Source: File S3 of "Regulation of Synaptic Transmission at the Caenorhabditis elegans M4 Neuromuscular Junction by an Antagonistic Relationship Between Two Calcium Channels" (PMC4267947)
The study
The authors use genetics, growth tests and counts of pharyngeal pumps to ask which genes control excitation of the muscles of the terminal bulb (TB), the posterior part of the feeding organ (pharynx). The anterior part is the corpus. eat-5 encodes an innexin (gap junction protein) involved in electrical coupling between corpus and TB muscles; slo-1 encodes a BK calcium-activated potassium channel.

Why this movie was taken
To show pumping in a living eat-5; slo-1 double mutant, for comparison with wild type and the eat-5 single mutant filmed in the companion files. The genotype is inferred from where the text cites this file; the file has no descriptive caption. It shows one first-stage (L1) larva, 1 to 3 h after hatching, mounted with E. coli DA837 bacteria on an agar pad. Single panel, DIC optics, 63x objective, no fluorescent marker, downsampled to 640 x 480. No clock or scale bar; the frame interval is not stated.

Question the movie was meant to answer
How often do the corpus and the TB contract in this larva, and how are their contractions related in time?

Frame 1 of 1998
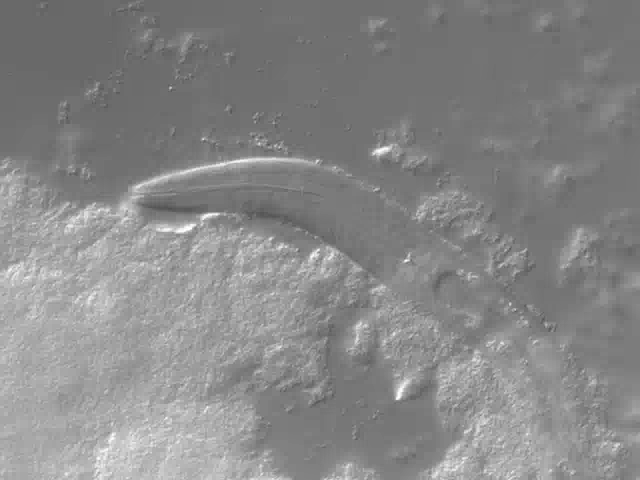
The pharynx of this L1 larva is a self-contained muscular pump. In normal feeding, the corpus and terminal bulb (TB) contract nearly together: radial muscle filaments pull the lumen open, the corpus draws in bacteria, and the TB grinder breaks them up. Relaxation closes the lumen and traps food while liquid is expelled. The narrow isthmus between them passes bacteria backward by occasional peristalsis. From other work, the MC neurons pace pumping, and excitation spreads from muscle to muscle through gap junctions. Losing the innexin EAT-5 weakens corpus-to-TB coupling, so the TB should depend more on other excitation, including input from the motor neuron M4. BK channels such as SLO-1 normally curb calcium-triggered transmitter release, so losing SLO-1 might strengthen M4's drive to the TB. The test is whether the TB contracts often here, and whether it keeps time with the corpus.

The larva lies with its tapered head at the edge of the bacterial lawn, so food is within reach of its mouth. Fine lines running back from the nose are probably the pharyngeal lumen lining, though cuticle ridges are possible. No open lumen or grinder is distinct, so I cannot yet tell whether either muscle group is contracted or at rest.

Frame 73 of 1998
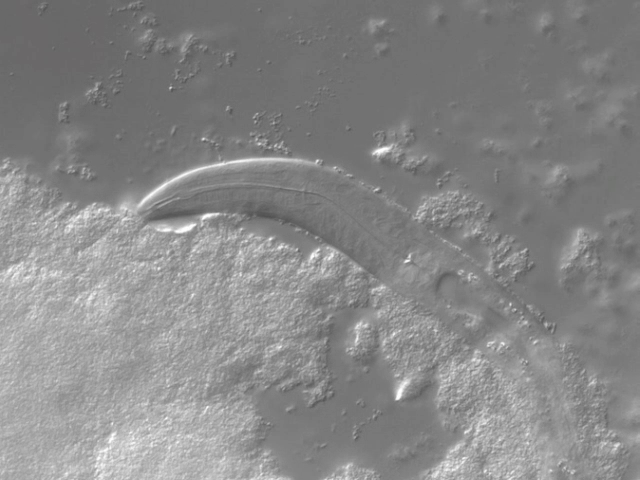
The larva is steering its mouth with its neck muscles while the rest of its body stays in place. Its nose dips into the bacterial lawn, lifts away, then dips again by the current frame. This is foraging driven by body-wall muscle, probably through nerve-ring motor neurons. The pharynx has its own muscles and nervous system, so these swings should not be counted as pumps.

The paired lines behind the mouth bend with the head and continue back along the middle of the body. This strengthens the case that they are the buccal and pharyngeal lining rather than cuticle ridges. At frame 53 the corpus muscle pumps briefly: the thin midline brightens and thickens from behind the mouth to a small cross-mark, and is thin again by 57, as it was at 49. The head is turning at the time, but the line does not thicken in the more strongly bent views, so radial contraction explains it better than tilt.

A bright forked fleck further back, probably the terminal bulb (TB) grinder, holds its place and outline through this pump, so the corpus seems to have contracted without the TB.

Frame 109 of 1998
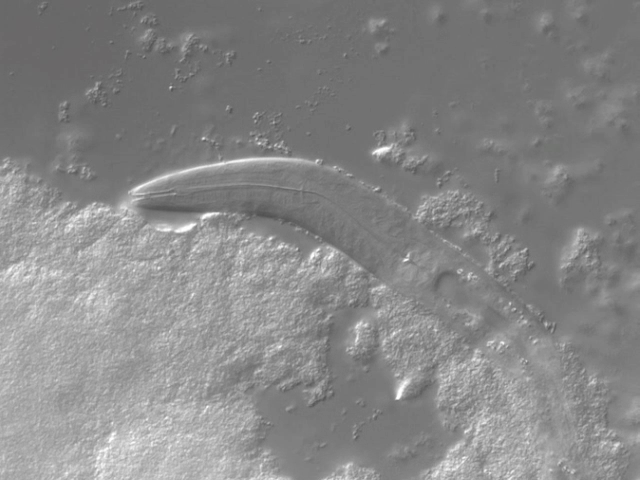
The corpus pumps twice, and the TB follows only the first time. At frame 81 the radial muscles pull the corpus lumen open, turning the thin midline into a thick, bright stripe. By 85 the corpus has relaxed and the TB is contracting: the bright forked outline of the grinder flattens and spreads. The grinder is back by 89, and the isthmus lining then stands out in its rear half until about 97, which is probably peristalsis carrying food into the bulb. In other work peristalsis always follows a pump [PMC6499512].

At 97 the corpus opens again, 16 frames after the first pump and with the head almost steady, which confirms that these lines are the pharyngeal lumen. This time the grinder keeps its outline and no new isthmus opening follows. The stripe ends abruptly at a small cross-mark, probably the corpus–isthmus junction. Excitation in this mutant therefore sometimes reaches the TB and sometimes stops at the back of the corpus, as weak coupling without EAT-5 would predict.

Each opening lasts fewer than 8 frames. By the current frame the corpus is relaxed, the neck muscles have lifted the nose, and the buccal walls show as two clear parallel lines.

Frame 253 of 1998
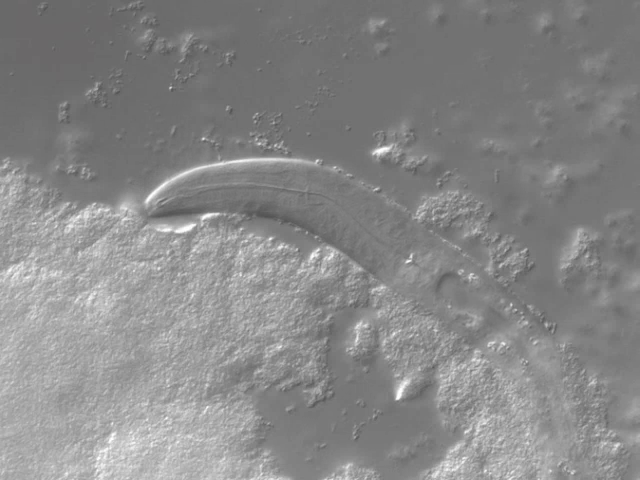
The TB contracts twice in this interval. At frame 173 and again at 229 the forked grinder loses its bright outline and spreads, while the head is nearly still and the lawn stays sharp, so neither bending nor refocusing explains it. The grinder is back within about 8 frames. After each contraction the isthmus lining becomes distinct just ahead of the bulb, at 177–185 and 233–237, then fades, as it did after the TB contraction at 85. This is probably peristalsis, which M4 is known to drive [PMC6499512].

The corpus lumen is a thin line in the views just before and during both events. That could mean the TB fired without the corpus, with M4 supplying the drive. However, these views are 4 frames apart and a corpus opening lasts fewer than 8, so a brief corpus pump could have fallen between them. Apart from that, no corpus opening appears between 109 and 253, a long pause after the earlier pair of pumps.

The neck muscles hold the head nearly still for most of the interval, then bend it so that the mouth points down into the lawn edge. The buccal lining looks short and oblique because of this tilt.

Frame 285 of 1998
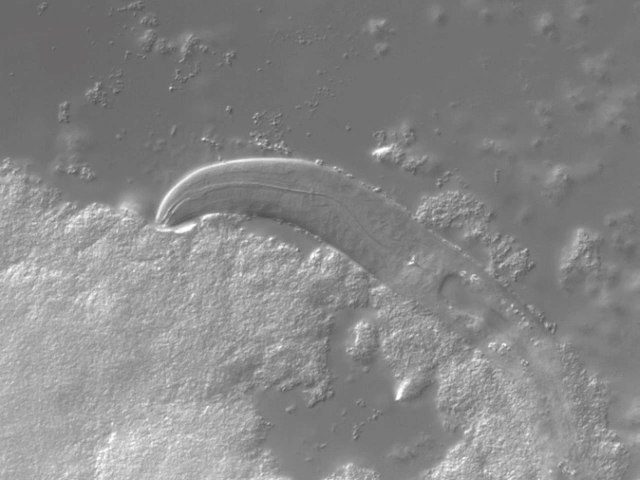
The pharynx makes a coupled pump followed by a corpus-only pump. At frame 261 the corpus opens along its length, and at 265, with the corpus relaxed, the TB contracts and the grinder loses its forked outline. The grinder is back by 269, and the isthmus lining is distinct just ahead of it at 269–273, so probable peristalsis again follows the TB contraction.

At 273–274 the corpus opens a second time, wide from behind the buccal cavity to the cross-mark and broadest at its rear end, in what is probably the metacorpus. It is closed at 269 and 277, so the contraction and relaxation took fewer than 8 frames. Head posture is nearly the same at 269 and 274, so radial muscle shortening explains the opening, not bending. The anterior isthmus stays shut behind the cross-mark.

The grinder keeps its outline at 273, 277 and 281, so the TB really missed this second pump; a delay like the earlier one would have shown. The second pump comes only 12 frames after the first, while the isthmus is still finishing its own contraction, so TB or isthmus refractoriness might add to the weak coupling.

The corpus has relaxed before the neck muscles curl the mouth down into the lawn edge.

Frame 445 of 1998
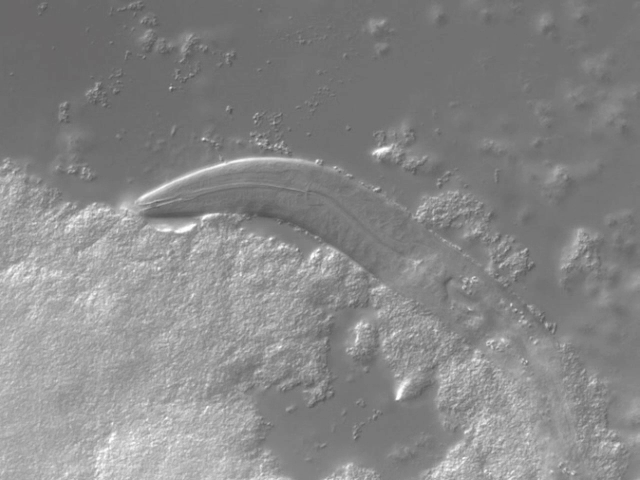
The pharynx pumps three times here, and the TB joins in twice. At frame 385 the corpus opens wide while the grinder loses its bright outline, so corpus and TB contract within the same few frames. The grinder is back at 389, and the isthmus lining is distinct ahead of the bulb from 389 to 397. At 397, 12 frames after the first, the corpus opens again and the grinder does not move: a corpus-only pump, like the one at 273.

At 441 the corpus opens part way, and in the current frame it has relaxed while the TB is contracting. The grinder has lost its forked outline, the isthmus lining shows clearly, and the clear space behind the bulb, perhaps the anterior intestinal lumen, has changed shape. The lawn stays equally sharp, so this is movement inside the pharynx. The TB has not fired alone; it follows the corpus by about 4 frames, and its contraction outlasts the corpus opening.

Meanwhile the neck muscles uncurl the head and lift the mouth out of the lawn edge, hold it nearly steady, then lower it slightly.

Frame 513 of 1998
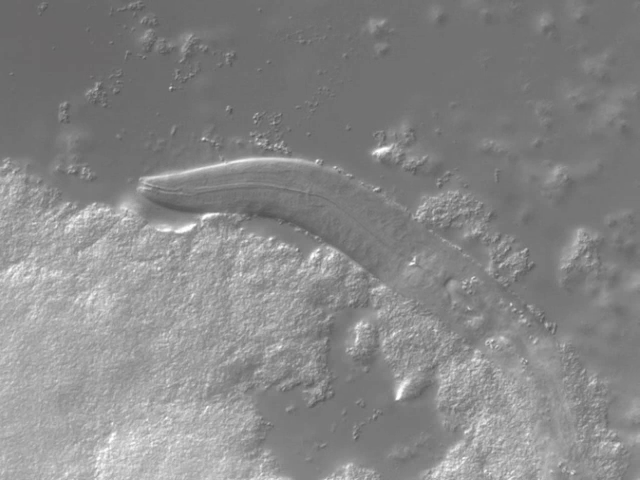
The pharynx repeats its pattern of a coupled pump followed by a corpus-only pump. The TB contraction seen at 445 ends first: the grinder's forked outline is back at 449, and the isthmus lining is distinct just ahead of the bulb at 449–453 before it fades. The opening moves back to the posterior isthmus as the TB relaxes, which fits peristalsis.

The corpus then opens as far as the isthmus junction at 489–490 and is closed by 493. The head is nearly still, so radial contraction explains it. The grinder dims while the corpus is open and is most disturbed at 493, so the TB contracts with a short lag behind the corpus. The posterior isthmus follows at 493–501.

At 505 the corpus opens wide again, 16 frames after the previous pump, and is closed at 509. This time the grinder keeps its outline and no isthmus opening follows, so the TB missed it.

The neck muscles dip the mouth, then lift it clear of the lawn by the current frame, with the corpus relaxed.

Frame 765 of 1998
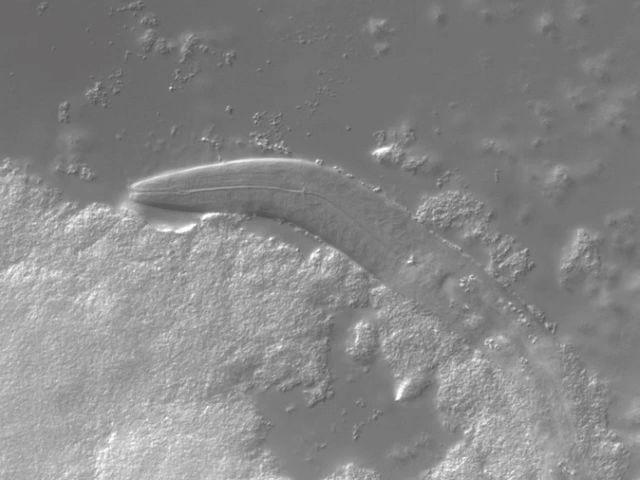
The larva pumps repeatedly while it forages. Corpus openings fall at 529, 549, 581, 625, 637, 689, 705 and 729, and another is in progress in the current frame. The TB contracts with only some of them. The grinder loses its outline at 585, 625 and 693, within 4 frames of a corpus opening, and each time the isthmus lining then clears just ahead of the bulb for about 12 frames. At 529, 549, 637, 705 and 729 the corpus opens widely but the grinder keeps its outline and no isthmus opening follows.

The corpus-only pumps at 637 and 705 come 12 and 16 frames after a coupled one. The head is in different postures at these pumps, so neck movement does not decide whether the TB joins in. Failure of excitation at the back of the corpus is the likelier reason, as expected with weak coupling.

In the current frame the corpus lumen is brighter and partly open, and the grinder has begun to dim, so this looks like the start of a coupled pump. The neck muscles lift the nose off the lawn edge, lower it and raise it again through the interval.

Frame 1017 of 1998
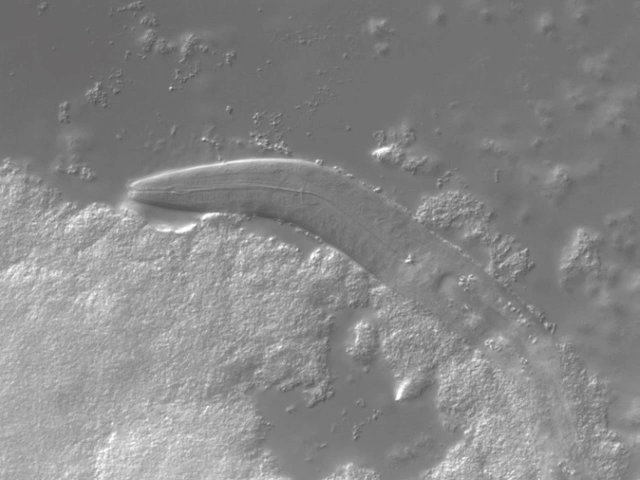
The pharynx keeps pumping while the larva holds its mouth nearly still for most of the interval, so the body-wall muscles barely disturb it. The pump under way at 765 reaches the TB: by 769 the corpus has relaxed and the grinder has lost its forked outline, then the isthmus lining clears ahead of the bulb until 777. The corpus next opens at 781, 817 and 861 with the grinder in place, so the TB misses three pumps in a row, spaced further and further apart.

At 905 and 965 corpus and TB contract together. The corpus is wide open in the same view in which the grinder is already displaced, and the grinder is still displaced 4 frames later when the corpus has closed. In these pumps the anterior isthmus, just behind the cross-mark, also opens, and the opening then moves back along the isthmus to the bulb over the next 8–12 frames. This travelling opening is what peristalsis should look like, and the clear lining at 975 is its last part.

The TB therefore does not fire independently here: each contraction in this stretch accompanies a corpus pump, but many corpus pumps lack one. In the current frame corpus, isthmus and TB are all at rest.

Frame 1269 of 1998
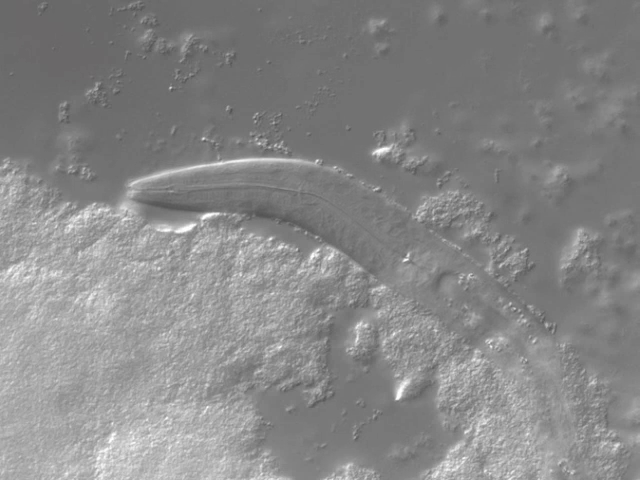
The corpus pumps at a slowing pace, and the TB joins only two of the pumps. At 1021 the corpus opens wide with the grinder displaced, and the isthmus opening travels back to the bulb by about 1033. Corpus-only openings follow at 1037, 1061, 1093, 1129 and 1173. Most are caught only part open, and their spacing stretches from 16 to about 44 frames. The grinder stays in place in all of them.

At 1205 corpus and TB contract together again. The grinder is still displaced at 1209, when the corpus has closed and the anterior isthmus is open, and the isthmus lining is distinct ahead of the bulb until 1221. The corpus then opens without the TB at 1225, which was only partial, and at 1265, just before the current frame. So a coupled pump may reset a run of corpus-only pumps that slow down until the next coupled one, though brief pumps can still be missed in views 4 frames apart.

The neck muscles make one dip, lowering the mouth to the lawn at 1059 and lifting it by 1101, then hold it still. Pumping goes on through both, so it is controlled separately from head movement. In the current frame the corpus is relaxed and the grinder has its bright resting outline.

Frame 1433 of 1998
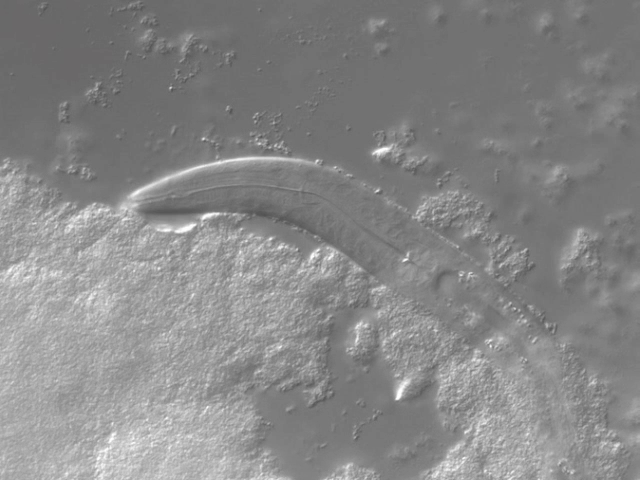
The TB contracts twice in this interval, each time with the corpus. At 1345 the corpus opens wide and the grinder loses its outline; at 1349 the corpus has closed, the grinder is still displaced, and the opening is moving along the isthmus, reaching the bulb at 1353–1357. A corpus-only pump follows at 1361, 16 frames after the first, with the grinder in place.

After a long pause the TB contracts again at 1421–1425. The grinder is already dimmed at 1421, when the corpus is only slightly open, and is fully displaced at 1425 with the corpus part open. Here the TB may have started as early as the corpus, which would fit some excitation reaching it from M4 rather than from the corpus alone, but views 4 frames apart cannot settle the order.

The grinder's bright outline is back by 1429, so the TB is not contracting in the current frame. What shows now is the aftermath: the isthmus lining is distinct just ahead of the bulb, as after every TB contraction so far, probably the last part of a peristaltic wave.

The neck muscles hold the head almost still until 1406, then lower the mouth to the lawn edge.

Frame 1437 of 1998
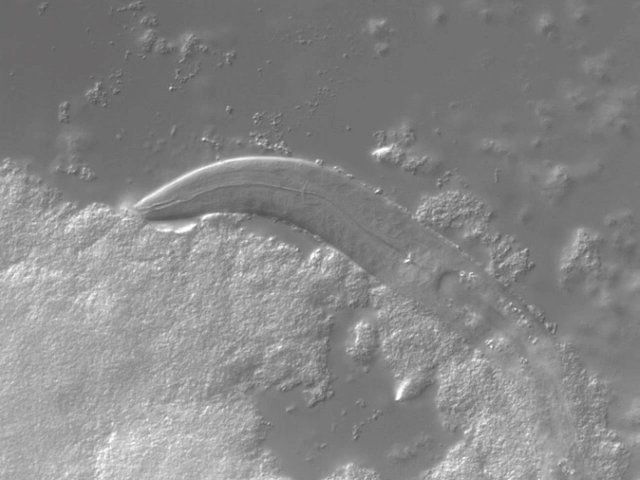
The neck muscles are still bending the head, driving the mouth further down into the lawn edge within about four frames. The bend is confined to the front of the head: the nose swings down and slightly back while the isthmus junction and the body behind it hold their place. This fits another quick foraging movement by body-wall muscle.

The corpus stays relaxed through the bend, its lumen a thin line back to the cross-mark at the isthmus junction. The buccal walls stand out more clearly as two lines, but probably because the head has tilted, since the lumen behind them does not widen.

The isthmus lining remains distinct just ahead of the TB but is slightly weaker than at 1433. This is probably the end of the peristaltic wave that followed the TB contraction at 1425. The grinder keeps its bright forked outline, so the TB itself is at rest: the muscle of the posterior isthmus is still active after both corpus and TB have relaxed, as expected if M4 drives it separately.

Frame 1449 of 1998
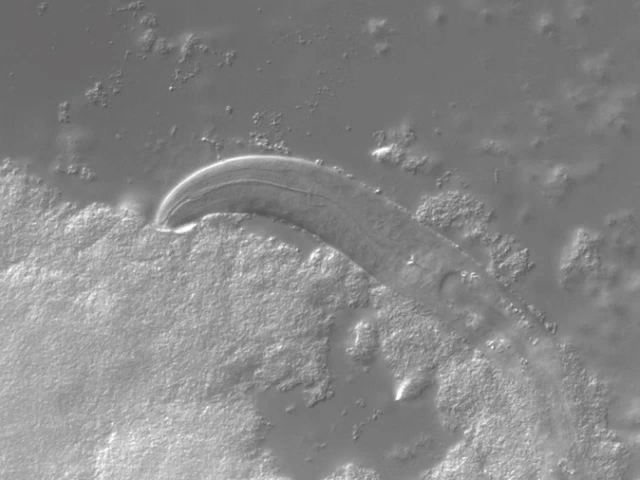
The posterior isthmus relaxes, ending the peristaltic wave that followed the TB contraction at 1425. Its lining is still distinct ahead of the bulb at 1437 and has faded by 1439–1441. The head moves only a little between those frames and the lawn stays equally sharp, so neck bending or refocusing is a less likely cause.

The grinder has its bright forked outline throughout, with only a small shift as the body bends, so the TB does not contract here. The corpus lumen also stays thin. The isthmus is therefore the only part of the pharynx that was still active, about 12 frames after the TB began to contract, and now the whole pharynx is at rest.

The neck muscles meanwhile keep curling the head until the mouth presses into the lawn edge. The fading cross-mark at the isthmus junction probably reflects that posture.

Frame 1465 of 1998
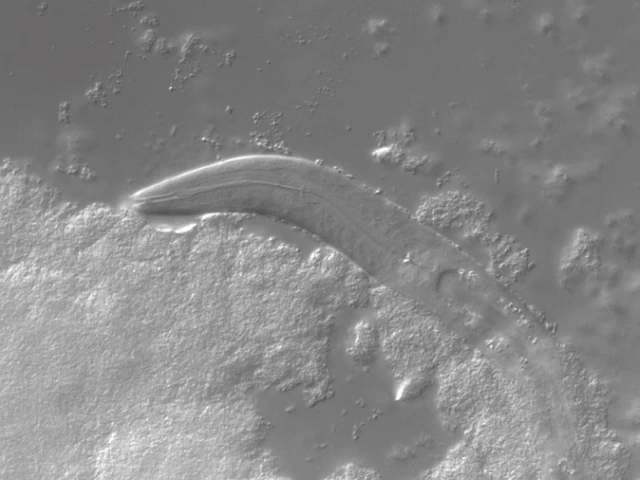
The neck muscles reverse the bend and swing the head out of the curl within about 16 frames, drawing the nose away from the lawn margin it had been pressing on and extending it forward to touch the edge further along. The body behind the isthmus junction stays in place, so this is the return stroke of a foraging movement. The cross-mark at that junction sharpens as the head straightens, which supports my view that it had faded because of posture.

The corpus probably makes one pump, caught only part open. Its lumen thickens and brightens from behind the mouth to the cross-mark at 1457 and is thin at 1453 and 1461. The head keeps swinging across all three views, so tilt alone should not produce so brief a change, and the corpus behind the bend changes too.

The grinder keeps its resting outline at 1457 and after, and the isthmus lining does not clear, so the TB did not join this pump. A corpus-only pump so soon after the nose leaves the bacteria shows that weak excitation, not posture, limits the TB.

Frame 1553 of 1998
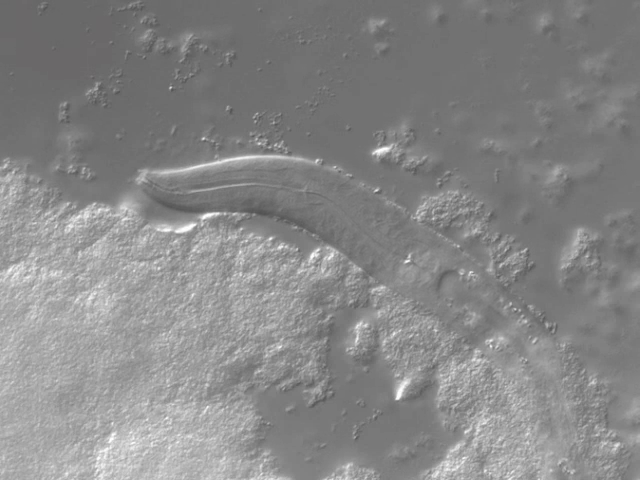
The neck muscles make a slow dip and then a quick reversal. They hold the nose near the lawn edge until frame 1509 and curl it down against the bacteria by 1538. By 1553 they have swung it up and clear of the lawn, so the front of the neck now bends the opposite way. This probably reflects activity switching between opposing body-wall muscles, since the body behind the isthmus junction stays in place.

The corpus is at rest for most of the interval and then probably pumps twice. Its lumen brightens and thickens along its length at 1541, with the head curled down, and again in the current frame, with the head bent up. It is thin at 1545 and 1549 between them. The same change in two opposite postures argues against tilt. Neither view catches a full opening, so both are probably the edges of brief contractions, 12 frames apart.

The grinder keeps its outline and the isthmus lining does not clear, so the TB takes part in neither pump up to the current frame. The TB has not contracted since 1425, its longest silence since the early frames apart from the gap from 1209 to 1345.

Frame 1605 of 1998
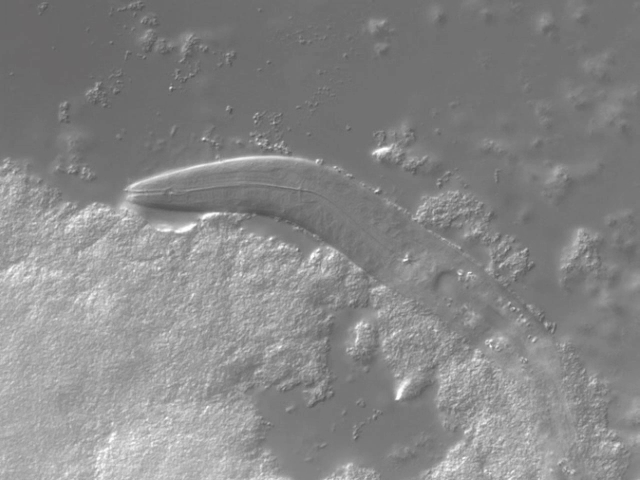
The corpus finishes its pump and then rests while the neck muscles return the mouth to food. The bright lumen at 1553 is thin by 1557, although the nose stays bent away from the lawn at least as far, so it was a corpus contraction and not tilt.

The lumen then stays narrow up to the isthmus junction through to the current frame. Even with views 4 frames apart no clear opening appears over these 48 frames, so the corpus pumps more slowly or intermittently here than in the middle of the movie, though an opening shorter than the spacing could be missed.

The neck muscles hold the nose up, lower it to the lawn edge by 1596, and lift it slightly by 1605. The paired buccal walls become clear as the head straightens. The grinder keeps its outline and the isthmus lining stays faint, so the TB neither joined nor followed the pump at 1553 and remains at rest.

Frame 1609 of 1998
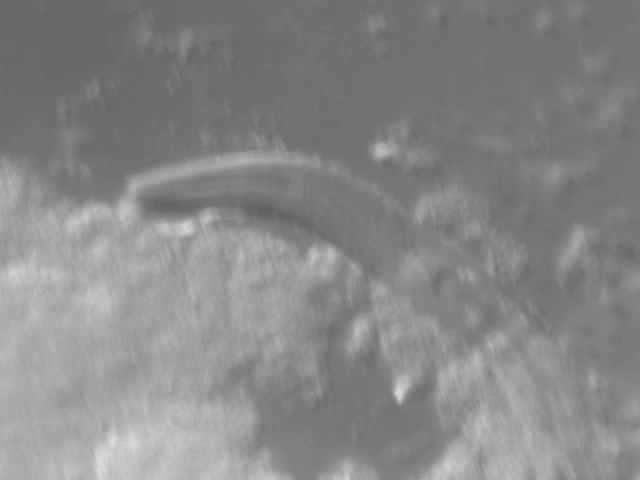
The larva shows no readable change in pumping here, because the whole field drops out of focus by 1607 and is still blurred in the current frame. The lawn and the larva blur together, so this is a focus change and not a pharyngeal event. The corpus lumen, the isthmus junction and the grinder all become invisible, so I can call neither corpus nor TB contracted or relaxed, and a pump could pass unseen. The blurred head outline keeps nearly the same arc, with the mouth end still beside the lawn edge, so the neck muscles have made no large bend.

The loss of focus is a useful control for earlier notes. At 445, 905 and 1425 the grinder lost its outline while the lawn stayed sharp, so refocusing did not cause those changes. Each was also followed by a clear isthmus lining, which supports real TB contractions there.

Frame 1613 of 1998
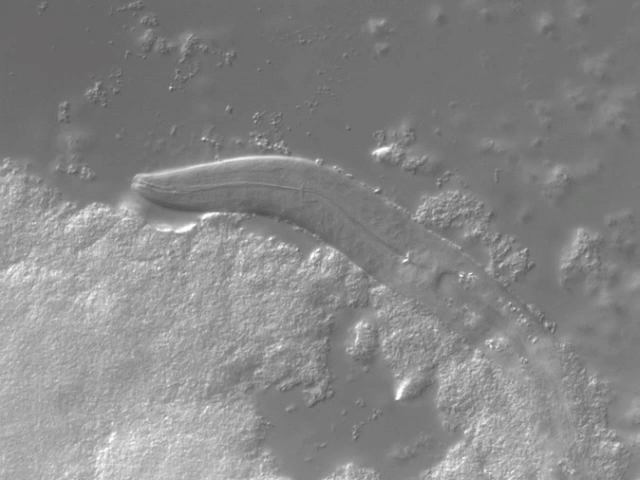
The posterior isthmus is active when the pharynx can be seen again, so the TB probably contracted during the blur. By 1612–1613 focus has returned, and the isthmus lining runs clearly back to the grinder. In this larva the lining has cleared like this just ahead of the bulb after each TB contraction I could see, and not after corpus pumps that the TB missed. It is therefore more likely the peristaltic wave that follows a TB contraction than a resting state. The focus has only just been reset, so a difference in depth could contribute.

The corpus lumen is a narrow line from the buccal cavity to the cross-mark, so the corpus has relaxed, and the grinder has its bright resting outline. If corpus and TB did contract together at about 1607–1609, this is the stage I would expect a few frames later. It can be counted only as an inferred TB contraction.

The neck muscles are starting to lift the nose, which now sits clear of the lawn edge.

